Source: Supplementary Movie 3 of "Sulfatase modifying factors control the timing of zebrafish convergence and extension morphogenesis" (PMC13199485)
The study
The authors ask what sets the timing of convergence and extension, the cell movements that narrow and lengthen the body axis. They use blastoderm explants: the animal-most third or so of the blastoderm, cut off at the 512-cell stage and cultured. Explants express acvr1b*, a constitutively active Nodal receptor, from injected mRNA. Sulf1 is an extracellular enzyme that removes 6-O-sulfate groups from heparan sulfate.

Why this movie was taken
To compare explants with different Sulf1 levels. Three labelled panels, left to right: WT control; sulf1 OE (overexpression by mRNA injection); MZsulf1-/- (maternal-zygotic sulf1 deletion mutant). Live transmitted-light (bright-field) greyscale, no fluorescent marker, 10x objective. Neighbouring explants may be partly in view. The methods give one stack every 10 min for 6 h; no clock or scale bar is seen in the frames supplied, and the movie's exact start and end are not stated. Coloured asterisks, if they appear, are author annotations.

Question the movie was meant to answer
Does the level of Sulf1 affect how and when the explants change shape?

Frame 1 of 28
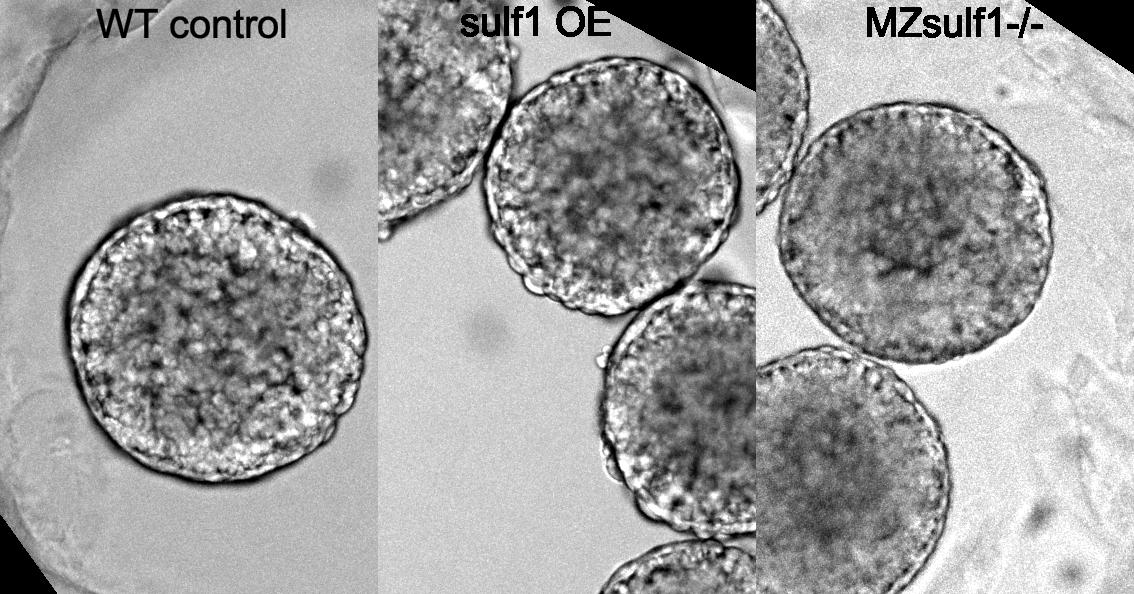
Each ball is a blastoderm explant, a few thousand or fewer embryonic cells freed from the yolk and from the embryo's own signals at its margin. The constitutively active receptor acvr1b* supplies Nodal signalling instead, which in similar explants induces mesoderm, endoderm and neural tissue and drives extension without a yolk. In the intact gastrula, cells polarise across the future axis, partly through planar cell polarity signalling, and wedge between one another, so tissue narrows and lengthens. Heparan sulfate on and around cells binds Wnt, FGF, BMP and other ligands. By trimming its 6-O-sulfates, Sulf1 can change how those ligands are held, spread and received, so the experiment asks whether too much or no Sulf1 shifts the onset or extent of extension.

At this point none of the three genotypes has a visible long axis. The explants are nearly round, so the cut edges have probably already drawn closed, with cohesion and surface tension rounding the tissue. A thin rim, probably the enveloping layer, bounds the denser deep cells. A few cells bulge from the sulf1 OE surface, perhaps loosely attached at the former cut; this alone is not evidence of a Sulf1 effect. Bright-field contrast cannot show cell fate or polarity, so shape will be the readout.

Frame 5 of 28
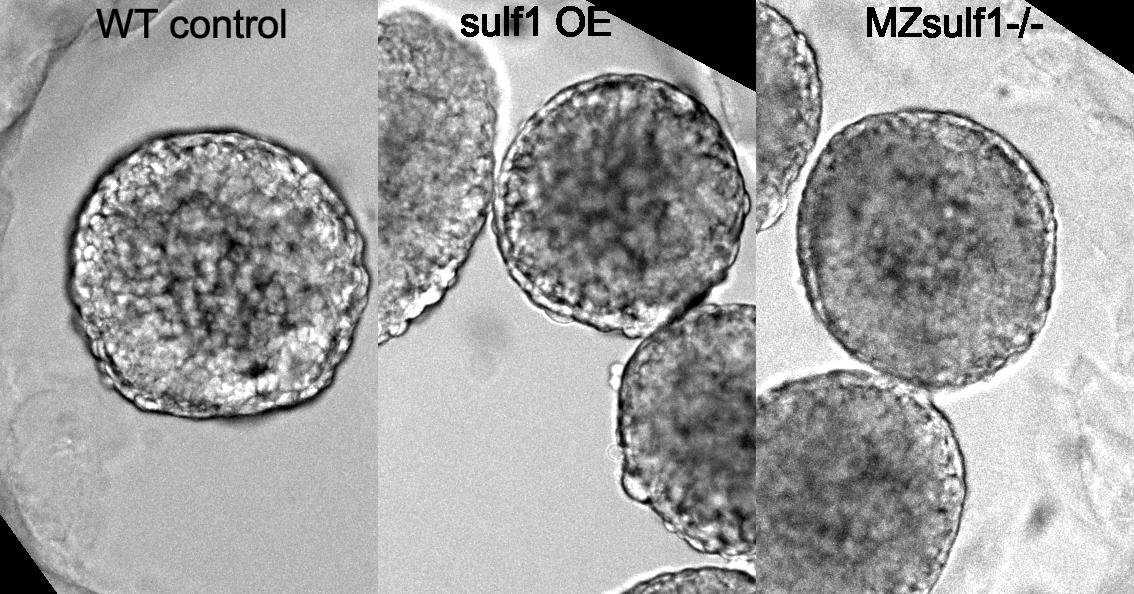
The sulf1 mutant explant may be starting to break its round symmetry, while the other two genotypes still lack a long axis. Over about 40 minutes, if each frame is one 10-minute stack, the MZsulf1-/- tissue goes from nearly circular to slightly oval, with straighter flanks and a length less than a tenth greater than its width. The authors' asterisk, which the movie legend says marks extension onset, appears beside it only in frame 3. The outline is then no longer than that of the other two, so the mark precedes measurable lengthening.

The sulf1 OE explant stays round. The WT explant becomes bumpier and flatter on one side without lengthening, so its cells are probably rearranging, or the ball is rolling, without a shared direction.

Mutant heparan sulfate should keep more 6-O-sulfates, which could change how cells receive the signals that set polarity or movement and so permit an earlier start. The shape change is still small, and tilting or contact with the neighbouring explant could mimic it; sustained lengthening would be the stronger test.

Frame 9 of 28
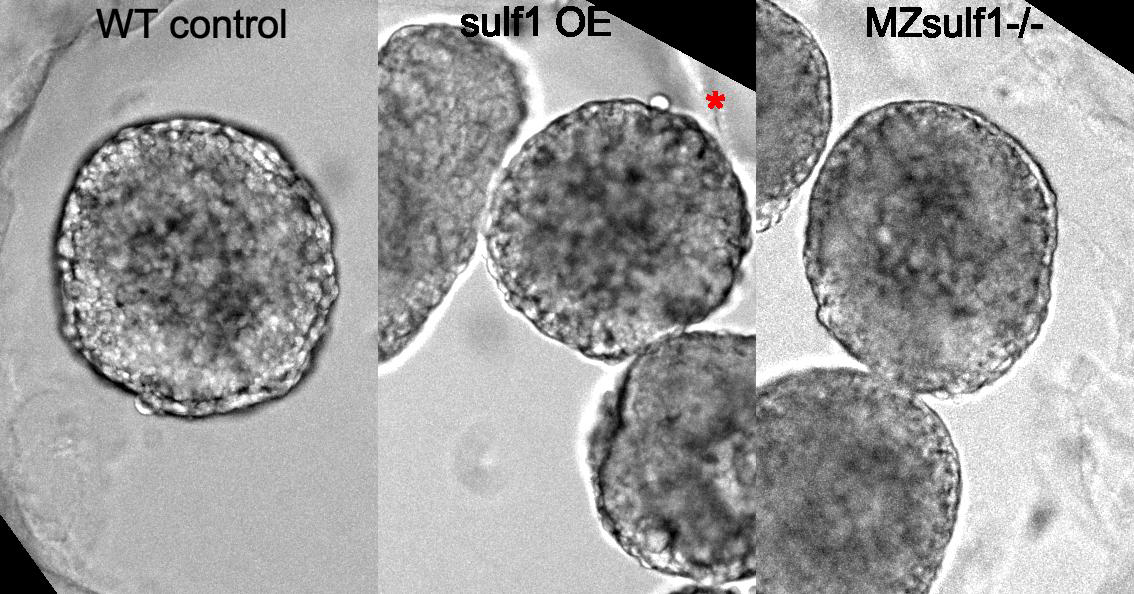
The mutant explant keeps lengthening, which strengthens the reading that its cells have begun convergence and extension. Over these four frames, about 40 minutes if each is one stack, the MZsulf1-/- tissue narrows by about 3% while its long axis grows by 4 to 5%, and length rises from just under 1.1 to about 1.15 times its width. Narrowing with lengthening is what cells wedging between neighbours would produce, though individual intercalations cannot be resolved here.

The WT tissue changes only slightly, from a little wide to a little tall with a flatter flank, so rolling is still possible. The sulf1 OE explant remains almost round.

The authors' onset asterisks reach WT in frame 8 and sulf1 OE in frame 9, after the mutant's in frame 3. By these marks loss of Sulf1 advances onset by about 50 minutes, while overexpression differs from WT by a single frame. Both adjacent explants in the OE panel are already changing: one is creased, and the other tapers and is longer than the round explant is wide. If they share the genotype, timing varies between explants.

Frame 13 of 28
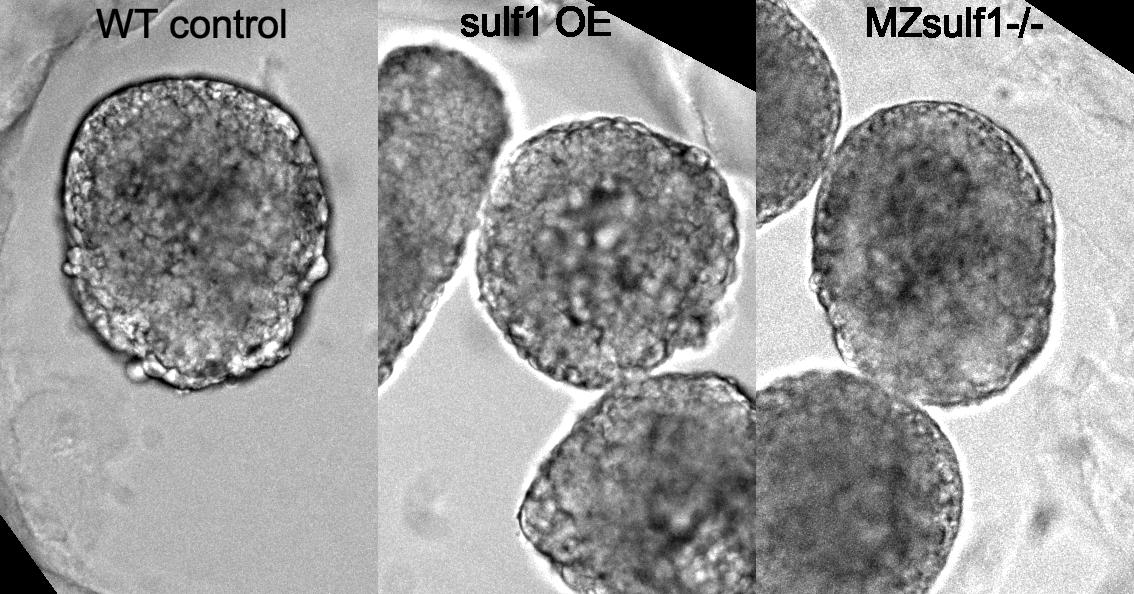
The WT tissue now begins to converge along a steady axis. Over about 40 minutes, if each frame is one stack, it narrows by roughly 5% while its length hardly grows, taking length from about 1.08 to 1.15 times width. This change builds steadily frame by frame, making rolling a weaker explanation. One WT end tapers while the other stays broad, so cell rearrangement is probably uneven along the new axis.

The MZsulf1-/- explant both narrows and lengthens by about 3%, going from about 1.15 to 1.25. WT is therefore about where the mutant stood 40 minutes ago and has not begun to catch up, which fits Sulf1 loss advancing onset, though this is one explant each.

The sulf1 OE explant remains nearly round despite its frame 9 onset asterisk, so that mark precedes any lengthening its outline shows. Cells protrude loosely from one flank, perhaps poorly attached or being shed. The explant touching it loses its crease and pushes out a pointed tip; if it shares the genotype, overexpression does not block shape change.

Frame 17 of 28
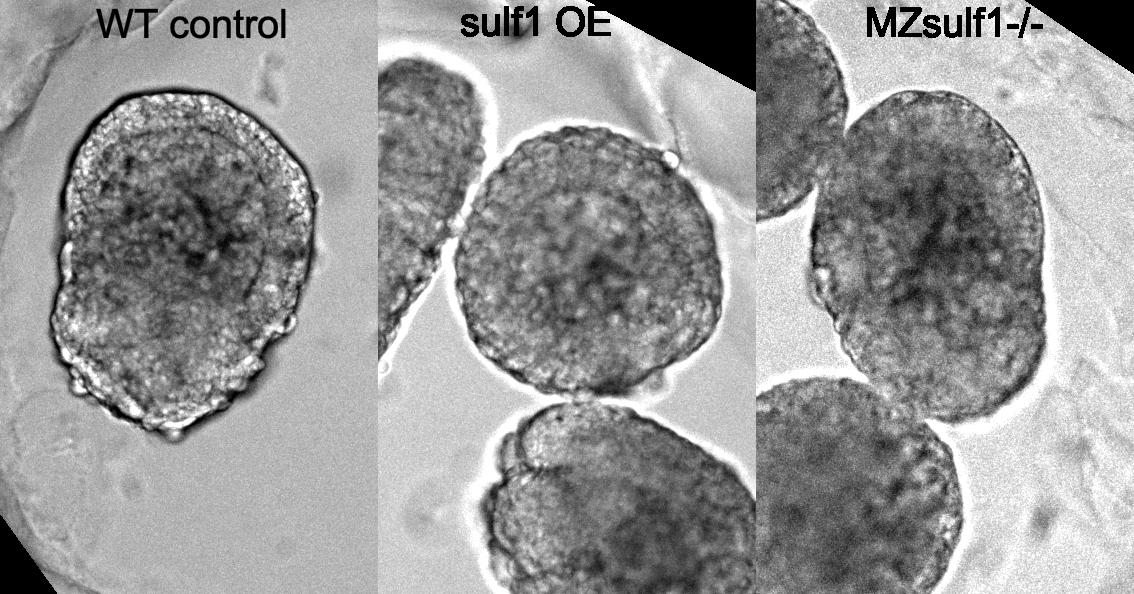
Both WT and MZsulf1-/- tissue are now clearly converging and extending. Over about 40 minutes, if each frame is one stack, each lengthens by nearly a tenth while its body narrows slightly, taking length to roughly 1.35 to 1.4 times width. Each also gains a shallow waist on one flank, so narrowing is uneven along the axis, perhaps because cells intercalate more strongly in one region. WT gains more than the mutant in this interval and the mutant's early lead has largely closed, which fits Sulf1 loss advancing onset rather than speeding extension.

The sulf1 OE explant remains almost circular. Its loose cells and nearby dark crease travel around the margin toward the neighbour it touches, so the ball is probably rolling; an axis pointing along the line of view could be hidden. That neighbour's pointed tip has become a blunt, folded end, and its far side is out of view, so its shape cannot yet be judged. In activin-treated frog animal caps, Sulf1 overexpression reduces elongation and strengthens non-canonical Wnt11b signalling (PMC4379729), so altered polarity could hold back the round explant here, but shape alone cannot say.

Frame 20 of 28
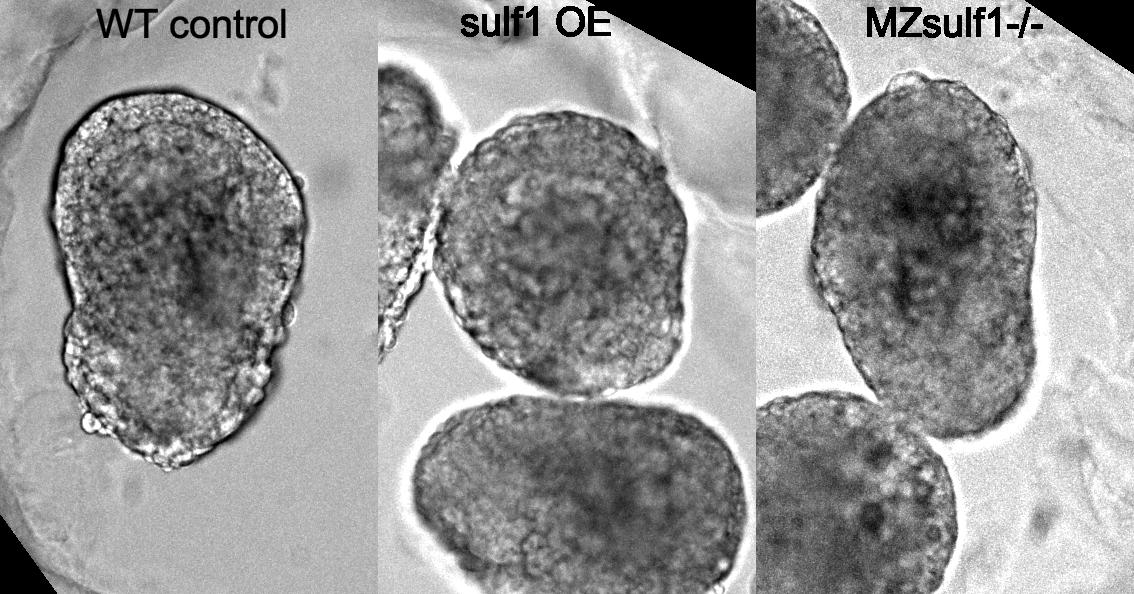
The sulf1 OE explant now begins to lose its round symmetry, so overexpression has not abolished shape change and a delay fits better than a block. Over about 30 minutes, if each frame is one stack, it narrows and lengthens a little in every frame, taking length from equal to width to about 1.15 times it. One flank flattens and the tissue tapers toward the neighbour it touches. Its cells have probably started to converge, but the ball is still shifting, so rolling could be turning a hidden axis into view.

The touching neighbour, now nearly all in view, is a smooth oval roughly 1.6 times as long as wide. If it carries the same overexpression, it has extended about as far as WT while the explant beside it is only starting, so Sulf1 level alone does not set onset.

WT and MZsulf1-/- tissue keep converging and extending, to roughly 1.5 and 1.55 times width. WT lengthens mainly at its tapered end, beyond a deepening waist, while its broad end stays put; force or intercalation is probably uneven along the axis. Cells bulge from that tapered end, and a few now do so on the mutant, perhaps from surface remodelling or shedding.

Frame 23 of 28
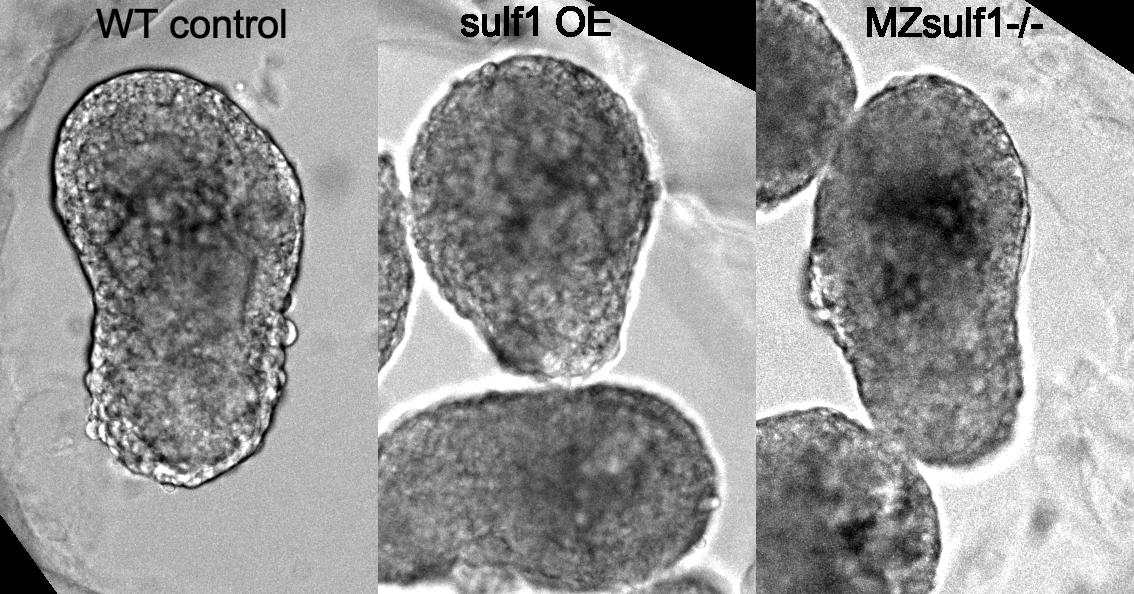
The sulf1 OE explant is now elongating in earnest, which strengthens the reading that its shape change came late rather than being blocked. Over about 30 minutes, if each frame is one stack, it lengthens by about a tenth, from about 1.15 to 1.3 times its width. The change is concentrated at the end facing its neighbour, which narrows into a blunt cone while the opposite end stays broad. A dark patch and loose, bright cells remain on that cone throughout, which argues against wholesale rolling, though turning or contact could still exaggerate it.

WT and MZsulf1-/- tissue continue to roughly 1.7 and 1.75 times width, so the mutant's early lead is nearly gone. WT's waist deepens and its far half becomes a parallel-sided extension. Deep tissue in the mutant's broad end darkens into a compact core, probably because it is thicker or denser there. All three genotypes thus form a broad end and a narrower, lengthening one. In other Nodal-induced explants, mesoderm markers are nearly always confined to one end (PMC7250581), so convergence may be strongest in one tissue, but bright-field cannot identify fate. The common geometry suggests Sulf1 level affects timing more than the form of extension.

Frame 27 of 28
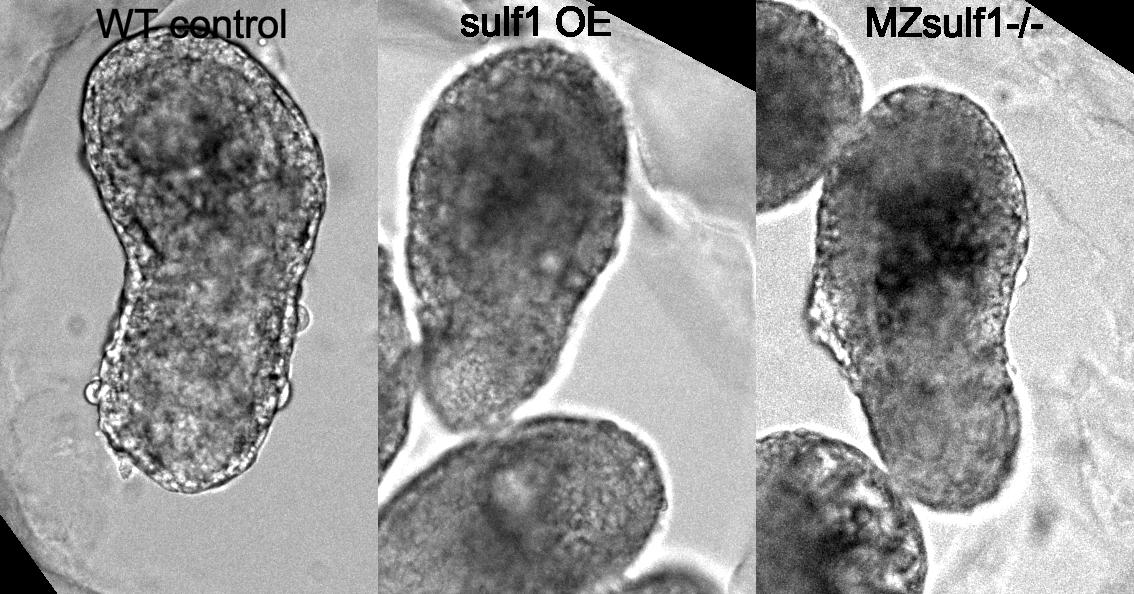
The sulf1 OE explant is now extending faster than the other two, so high Sulf1 has not disabled the machinery of convergence and extension. Over about 40 minutes, if each frame is one stack, its tissue lengthens by about a fifth and its broad end narrows by about a tenth, taking length from 1.3 to roughly 1.85 times width. The tip swings into the gap between two neighbours, mostly after frame 24, and its bright patch moves from the edge onto the visible face. Some turning or squeezing has therefore probably exaggerated the gain.

WT and MZsulf1-/- tissue lengthen by roughly a tenth, each to about 1.9 times width. Both waists tighten while the broad ends barely narrow, so convergence now acts mainly there and in the extension. A dark crease at the WT waist may be a fold or tissue boundary.

WT has caught up with the mutant and OE nearly so. That favours a difference in when the main explants started over one in their capacity to extend, with one main explant per condition.

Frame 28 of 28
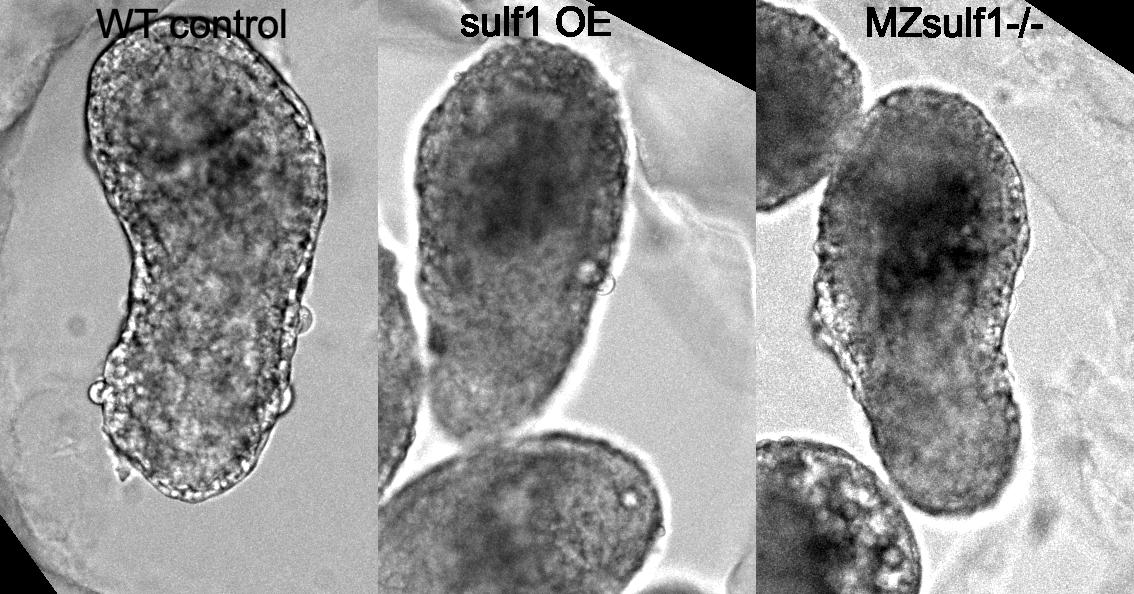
All three genotypes end the movie as elongated tissue, which favours a difference in when convergence and extension begins more than in whether cells can do it. Over this last step, about 10 minutes if each frame is one stack, WT and sulf1 OE tissue lengthen by a few percent and narrow slightly, reaching roughly 2.0 and 1.9 times width. MZsulf1-/- tissue barely lengthens, at about 1.9 to 2.0, so the earliest starter may be slowing, though one step cannot show a plateau.

The sulf1 OE explant is probably still turning about its long axis: a bright cell on its face shifts to the flank, where a rounded cell now protrudes, and the kink there smooths out. Its ratio is therefore approximate. The crease at the WT waist has faded, making a transient fold likelier than a tissue boundary, while a dark band now crosses the broad end, perhaps another fold or denser deep cells.

Altered ligand handling by heparan sulfate remains a plausible cause of the timing shift, but this movie shows neither signalling nor polarity, and follows one main explant per condition.

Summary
Each explant contains embryonic cells that receive Nodal-like signalling from acvr1b* instead of the embryo's margin. In similar explants, Nodal signalling induces mesoderm, endoderm and neural tissue and lets cells polarise and intercalate, narrowing and lengthening the tissue without a yolk (PMC7250581). Sulf1 trims heparan sulfate and could change how cells hold and receive ligands; in frog explants extra Sulf1 reduces such elongation and strengthens Wnt11b signalling (PMC4379729).

Times assume one 10-minute stack per frame, counted from frame 1. All three explants begin nearly round. Length reaches about 1.15 times width at 80 minutes in MZsulf1-/-, 120 in WT and 190 in sulf1 OE, which stays round until 160. WT catches up with the mutant by about 220 minutes, and OE extends fastest after that. By 270 minutes, length is about 2.0 times width in WT, 1.9 to 2.0 in the mutant and 1.9 in OE. Each tissue keeps a broad end and grows a narrower one, so extension is regional. Intercalation is the likely cause, but individual cell movements, fates and signals were not visible.

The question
Partly. In the main explants, Sulf1 level goes with when shape changes: mutant first (frames 5 to 9), WT next (9 to 13), OE last (17 to 20). Final shapes are similar (frame 28), so timing differs more than capacity to extend.

The size of the shift is uncertain. The onset asterisks fall at frames 3, 8 and 9, putting OE only one frame after WT, whereas its outline stays round until after frame 17; rolling could have hidden an earlier axis. The legend's key, read literally, calls the mutant's mark delayed and the OE mark precocious. That reverses the order seen here, so the words are probably swapped unless the panels began at different embryonic ages. Two comparisons weaken the order. Both neighbours of the OE explant extend before it does, one being about 1.6 times longer than wide by frame 20. The WT control in the paper's first explant movie is marked at frame 4 and reaches about 1.8 by frame 20, ahead of the mutant here. Replicates matched for age are needed.

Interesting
1. All three tissues keep a broad end while the other narrows, with a waist in WT and mutant, and the mutant's broad end gains a dark core. Polarised intercalation may be confined to one mesodermal territory; mesoderm markers sit at one end of similar explants (PMC7250581). The shape is clear; the cause is a guess. Tracking labelled nuclei alongside mesodermal and neural reporters would test it.

2. Explants in the OE panel change shape at very different times. Uneven mRNA dose, explant size or contact could set onset alongside Sulf1. I am fairly sure of the variation, but not of the neighbours' genotype or full outlines. Culturing explants singly, with co-injected tracer to measure dose, would separate these causes.

3. Rounded cells bulge from the WT extension and the mutant's waist flank, and a mutant neighbour gains large bright bodies from about frame 20, most by frame 28. These could be extruded or dying cells, or surface cells pushed out as tissue narrows. The bulges are clear, their identity is not. A membrane label with a live caspase reporter would distinguish these possibilities.

